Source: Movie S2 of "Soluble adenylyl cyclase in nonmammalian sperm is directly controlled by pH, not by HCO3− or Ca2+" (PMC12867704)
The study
The authors ask how soluble adenylyl cyclase, an enzyme that makes the messenger cAMP, is regulated in sea urchin and salmon sperm compared with mammals, using recombinant enzyme, mutants, modelling and live sperm.

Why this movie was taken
It is the salmon part of a caged-cAMP test run in two species. Sperm of Salmo salar are kept in artificial seminal fluid and loaded with DEACM-caged cAMP, an inactive form that a flash of UV light (390 nm in the methods) converts to free cAMP inside the cell. Dark-field imaging on an inverted microscope with an EMCCD camera; sperm scatter light and appear bright on black, with no fluorescent marker. Single panel, labelled "before UV" and then "after UV". The methods give 40 Hz recording for salmon; no clock is printed, about half the frames are duplicates, and playback speed and flash energy are not stated. Scale bar 100 µm.

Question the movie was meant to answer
Does releasing cAMP inside salmon sperm affect their movement, and if so, how and with what timing?

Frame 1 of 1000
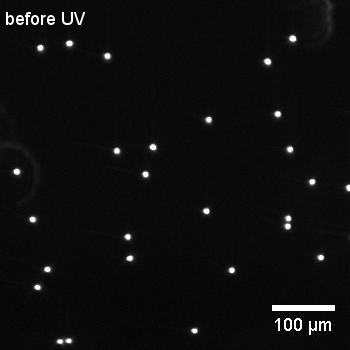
These are Atlantic salmon sperm in artificial seminal fluid, which should hold them in the quiescent state they keep before spawning. Each cell has a compact head, a small midpiece whose mitochondria help supply ATP, and a single flagellum driven by dynein motors sliding along axonemal microtubules. In salmonids, other work shows that high external potassium in seminal fluid suppresses motility. Release into fresh water lowers potassium, hyperpolarizes the membrane, and raises Ca²⁺ and cAMP; cAMP then acts through protein kinase A to phosphorylate flagellar proteins and start the beat. Swimming usually lasts under a minute (30 to 60 s, PMC3912916).

The UV flash will free cAMP inside the cells, bypassing both the fresh-water trigger and the adenylyl cyclase. If motility starts while the cells are still in seminal fluid, cAMP is sufficient to override that block.

For now the caged cAMP should be inactive. About 27 sperm lie scattered, mostly singly. Their heads are compact and unstreaked, but a short exposure would also freeze a swimmer, so this alone does not show rest. More than a dozen heads trail a faint, straight or gently curved flagellum, nearly all toward the same side. Active tails would be expected to carry waves and point in many directions, so these axonemes are probably resting. One frame cannot prove immobility; the next pre-flash frames must show that heads and tails hold position.

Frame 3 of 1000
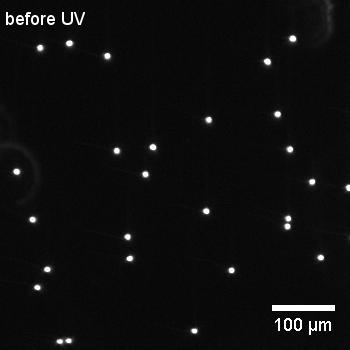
The sperm remain at rest, as expected while their cAMP is still caged. Every head holds its place to within about a micrometre, including both close pairs. Frames 1 and 3 are separate exposures, so at least 25 ms apart at the stated 40 Hz. Activated salmonid sperm typically swim at 100 µm/s or more, so a free swimmer should have moved at least a few micrometres. None did, which argues against progressive swimming, although slow drift or an occasional twitch would need a longer stretch to show.

The flagella of more than a dozen cells lie straight or gently curved and extend mostly toward the same side, probably combed by earlier fluid flow. They carry no obvious travelling bends, so the dyneins are probably not driving a beat, though two images cannot exclude a weak one.

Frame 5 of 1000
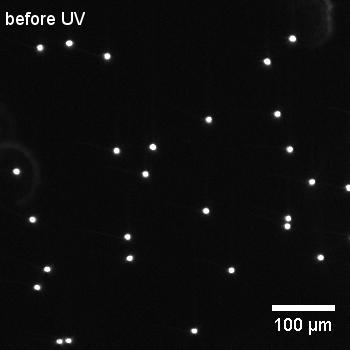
The sperm remain quiescent, and no cell has started swimming. Every head stays within about a micrometre of its earlier place, and both close pairs keep their spacing. What little displacement there is averages about a third of a micrometre, in roughly the same direction for many cells. That fits passive drift or stage movement better than self-propulsion, which would send cells off along their own headings.

Frames 1 to 5 span at least 50 ms, enough for a salmonid sperm at 100 µm/s to cover 5 µm or more, so the case against progressive swimming is a little stronger. It also suggests that loading the caged compound has not itself activated these cells, and that little free cAMP is leaking from the cage, although cAMP is not measured here. The visible flagella keep their aligned, nearly straight shape, which also fits resting axonemes.

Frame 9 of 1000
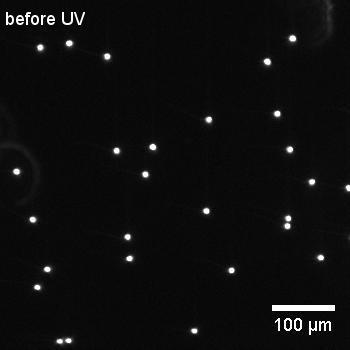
The sperm are still quiescent, with no sign that any flagellum has begun driving its cell forward. Every head stays within about a micrometre of its place, and both close pairs keep their spacing. Frames 1 to 9 cover at least 100 ms, in which a sperm swimming at 100 µm/s would travel 10 µm or more, so progressive swimming is now unlikely for any cell in view.

Stillness of the heads alone does not show why they rest, because heads stuck to the glass would also hold position. The flagella help here: more than a dozen stay as the same thin, straight or gently curved lines through successive exposures. Salmonid flagella typically beat at tens of hertz (about 50 Hz in rainbow trout, PMC10086386), and a beating tail on a stuck head would change shape or blur from one exposure to the next. Dynein inactivity is therefore the better explanation, although a very weak beat could escape detection. Whether these cells are free and able to swim can only be judged after the flash.

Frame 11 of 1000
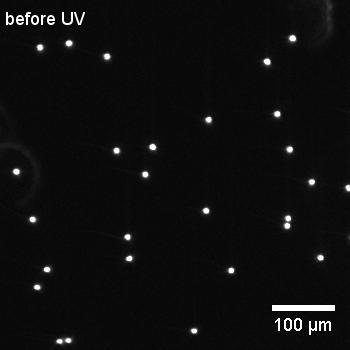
The sperm remain quiescent, and no cell has begun to swim while the cAMP is still caged. Heads have shifted by about half a micrometre, at most about 1.2 µm, mostly in the same direction, and both close pairs keep their spacing, which again fits passive drift or stage movement rather than flagellar thrust. The visible tails, including those of several central cells, keep nearly the same straight or gently curved lines as before. This supports an unbent, resting axoneme in more than a dozen cells, though a few tails remain too faint to judge.

Frames 1 to 11 span at least 125 ms, which makes a steady baseline but a short one. It cannot exclude rare spontaneous activation over seconds, so the size and synchrony of any response after the flash will matter more than the movement of a single cell.

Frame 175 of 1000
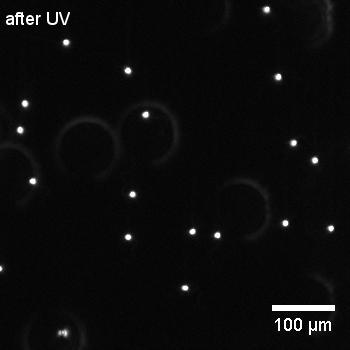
The sperm have switched from rest to vigorous swimming while still in seminal fluid, so freeing cAMP probably bypasses the block that keeps them quiescent. Until the flash near frame 99 every head only drifted, by about 3 µm in one direction, with tails straight. The first heads move by frame 107, about four distinct images after the flash, and several tails become wavy at or just before that time. Of 27 sperm, about 17 are under way by frame 113 and 24 by about frame 127. So brief and staggered a delay would leave room for PKA to phosphorylate axonemal proteins and release dynein, though neither step is visible here.

The path then changes. The first runs are nearly straight, at about 26 µm between distinct images; from about frame 135 they curl, and by frame 175 many cells trace same-handed loops about 50 µm across. In rainbow trout sperm, straight runs go with symmetric flagellar waves and turns with asymmetric waves and a local Ca²⁺ rise (PMC8430650), so asymmetry probably develops after the beat starts.

A head spreading into a blurred ring shows a cell leaving focus, so fewer sharp heads need not mean cell loss. One cell never responds, and another only creeps. A speed of 26 µm per 25 ms would be implausible, so the displayed images are probably spaced more widely than the camera interval. This movie alone cannot exclude a UV effect.

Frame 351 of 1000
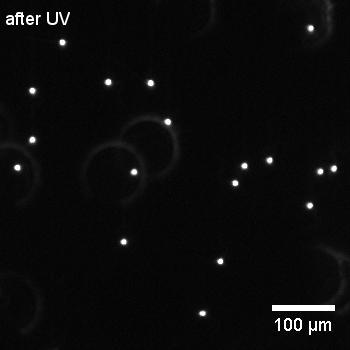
The sperm keep up the swimming that uncaging set off, so their axonemes still have enough cAMP-dependent drive, and enough ATP, to sustain the beat. About 17 heads remain in focus, nearly the same as before. The swimming is nevertheless changing: the typical step falls from about 22 to 19 µm between distinct images, and the turn per image rises from about 50 to 60 degrees, so loops tighten from about 50 to just under 40 µm and close in roughly six images. That is around a dozen or more loops since the last note. The flagellar beat is therefore probably becoming weaker and more asymmetric, even though almost no cell has stopped.

The focused cells all turn one way, but two large defocused rings circle the opposite way. Those sperm probably swim along the opposite chamber wall, where the same beat asymmetry looks mirrored. The rings keep their size here, so they are cells at a steady depth rather than cells crossing the focus.

Two focused heads stay put. One has not responded since the flash; the other is the weak late responder, which crept to this position and then stopped.

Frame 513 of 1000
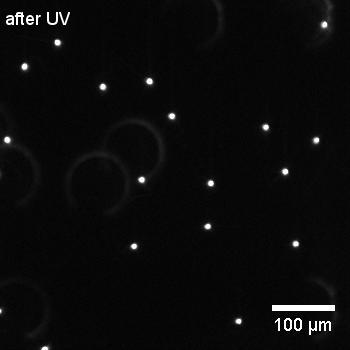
The population is still swimming, but a minority of sperm have now stopped. Five of about 18 focused heads hold position through a whole loop, compared with two in the last note. The three additional ones rest where no head lay then, and one of them can be followed from full swimming to rest. A sixth cell creeps, mostly a few micrometres per distinct image.

The remaining swimmers are slightly slower, typically about 17 µm per distinct image against 19 before, and still close a same-handed loop in about six. Weak, gradual slowing across the population and abrupt stopping of single cells therefore run side by side: declining cAMP signal or ATP could slow all cells, with each one arresting when it falls below its own threshold.

Sticking to the glass does not explain the stops well, because a stuck cell with a beating tail should rock and blur its flagellum. Three of the resting cells instead keep a thin, straight tail through many images, so their axonemes have probably gone quiet.

The two defocused sperm still circle the opposite way near their earlier positions, supporting stable swimming at another depth.

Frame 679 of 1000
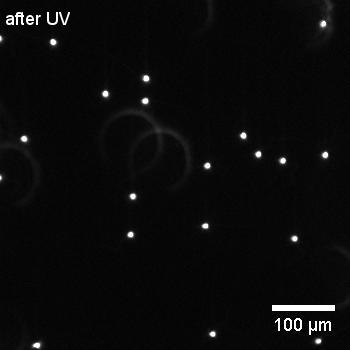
More sperm have dropped out of swimming, though the cAMP-triggered beat still drives most of the population. Eight of about 20 focused heads now hold position through a whole loop, up from five of about 18. Most of the remaining swimmers cover roughly 12 to 19 µm per distinct image in same-handed loops; the typical step is now about 15 µm against 17 before, so the decline goes on in cells that still swim. One moves only 5 to 12 µm at a time on a flatter arc, so its flagellar drive is probably weakening.

Staggered stopping could reflect differences in how much cAMP each cell received or how fast phosphodiesterases and phosphatases reverse the signal. ATP exhaustion would look similar, and head tracks cannot separate them.

The defocused sperm are running down too. The pair that circled the opposite way has slowed from about 15 to about 3 µm per distinct image, on nearly straight paths, and its rings now overlap. Another defocused cell still circles the opposite way, but takes about twice as many images per loop as a typical focused swimmer. Loss of drive therefore also affects cells at another depth.

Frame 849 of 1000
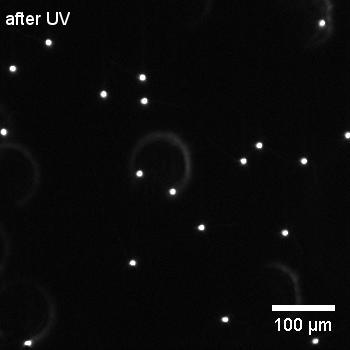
Motility is now running down: about 12 of 20 focused sperm hold position through a whole loop, up from eight of about 20. The eight earlier resting cells are all still at rest and none has visibly restarted; four more have joined them.

Several resting heads have shifted 5 to 15 µm the same way since the last note. That fits slow drift of loose cells and weakens sticking to the glass as the general cause of stopping.

The swimmers now differ widely. One still makes tight loops at 17 to 21 µm per distinct image, others cover about 11 to 17 µm, and two manage only about 4 to 12 µm on more open arcs. Progressive loss of dynein drive would produce this slowing before arrest, probably through cAMP breakdown, dephosphorylation of PKA targets or ATP depletion, which the movie cannot separate.

The defocused rings now barely move and no opposite-way circling is evident, so arrest probably extends to other depths.

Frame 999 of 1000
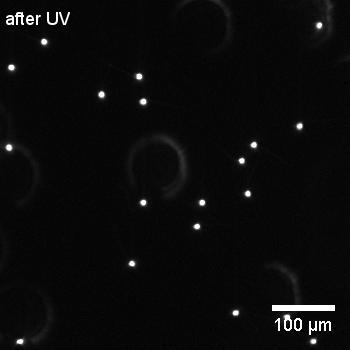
The cAMP-triggered motility is nearly spent, with 15 of 19 focused sperm now holding position through six successive images. All 12 cells at rest in the last note remain at rest, and three more rest where no head lay then, so stopping appears lasting on this timescale. Most earlier resting cells have drifted a few micrometres the same way, again suggesting loose cells rather than general sticking. Several keep a straight, unwaving tail, as expected for a resting axoneme.

Two sperm still swim at about 10 to 18 µm per distinct image and complete only a little over half a loop in six images. Their loops, about 35 to 45 µm across, are only modestly wider than those of earlier swimmers, so slower swimming explains much of the lower turning rate, with perhaps a slightly more symmetric beat. Two others creep about 4 to 5 µm at a time along nearly straight paths. One of them had swum in tight loops and then slowed and straightened together, as expected if dynein drive and bend asymmetry fail in the same cell.

The cAMP pulse therefore probably starts a finite bout of swimming in seminal fluid, rather than permanent motility. cAMP breakdown, PKA-target dephosphorylation or ATP depletion could end it; restarting cells with a second release would favour signal loss over energy exhaustion.

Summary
Salmon sperm stay quiescent in seminal fluid. In salmonids, other work links the fresh-water trigger to hyperpolarization, Ca²⁺ and cAMP, with PKA then enabling axonemal dynein. Uncaging supplies the cAMP step directly.

Before the flash near frame 99 heads only drifted, about 3 µm together, and more than a dozen tails lay straight and still. The first heads moved by frame 107. About 17 of 27 sperm were under way by frame 113 and 24 by about frame 127; one never responded. First runs were nearly straight, about 26 µm per distinct image. From about frame 135 they curled into same-handed loops, about 50 µm across near frame 175 and under 40 µm by frame 351.

Swimmers then slowed steadily, from a typical 22 µm per distinct image (frames 175 to 200) to 19 (300 to 351), 15 (600 to 679) and 10 (930 to 999). Meanwhile cells stopped one by one. Heads holding position numbered 2 of about 18 in focus (frame 351), 5 of about 18 (513), 8 of about 20 (679), 12 of about 20 (849) and 15 of 19 (999). No lasting restart was seen, and several stopped cells had straight tails. Lost cAMP signalling or ATP depletion could end the bout.

Seconds cannot be assigned reliably, because steps of about 26 µm look too large for 25 ms; the displayed images are probably spaced more widely.

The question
Yes: releasing cAMP apparently switches resting salmon sperm to vigorous swimming without the fresh-water trigger. Heads start within about four distinct images of the flash, most cells within about eight and nearly all within fourteen. The pattern is straight first, then tight circles, with gradual slowing and arrest of most cells by frame 999.

The movie answers clearly whether and how movement changes, and gives timing in images rather than seconds. It shows no UV-only or uncaged-compound control, so cAMP specificity must come from elsewhere. PKA, membrane potential and detailed flagellar waveform were not seen.

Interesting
1. Swimmers slow together but stop individually. Some fade to a creep; others halt within a few images, as one does near frame 595, and stay put. Arrest may follow a threshold in cAMP, phosphorylation or ATP. I am confident of the pattern, not the cause. A second flash, phosphodiesterase inhibition and single-cell ATP imaging would separate these.

2. Path curvature changes during the bout: straight at onset, tightly curved in the middle, and nearly straight again in several cells that creep before stopping. In rainbow trout sperm, turns go with asymmetric flagellar waves and a local Ca²⁺ rise (PMC8430650), so Ca²⁺ may rise after cAMP and fall again late. I am confident of the path change, not of Ca²⁺. High-speed flagellar imaging with a Ca²⁺ indicator would test it.

3. Focused sperm circle one way, while defocused cells circled the other way, and those that circled near mid-field slowed and stopped as well. This probably reflects one intrinsic asymmetry seen at opposite chamber walls. I am fairly sure of the rotation, since loops are sampled about six times, and moderately sure of the explanation. Three-dimensional tracking, with focus at each wall, would check it.

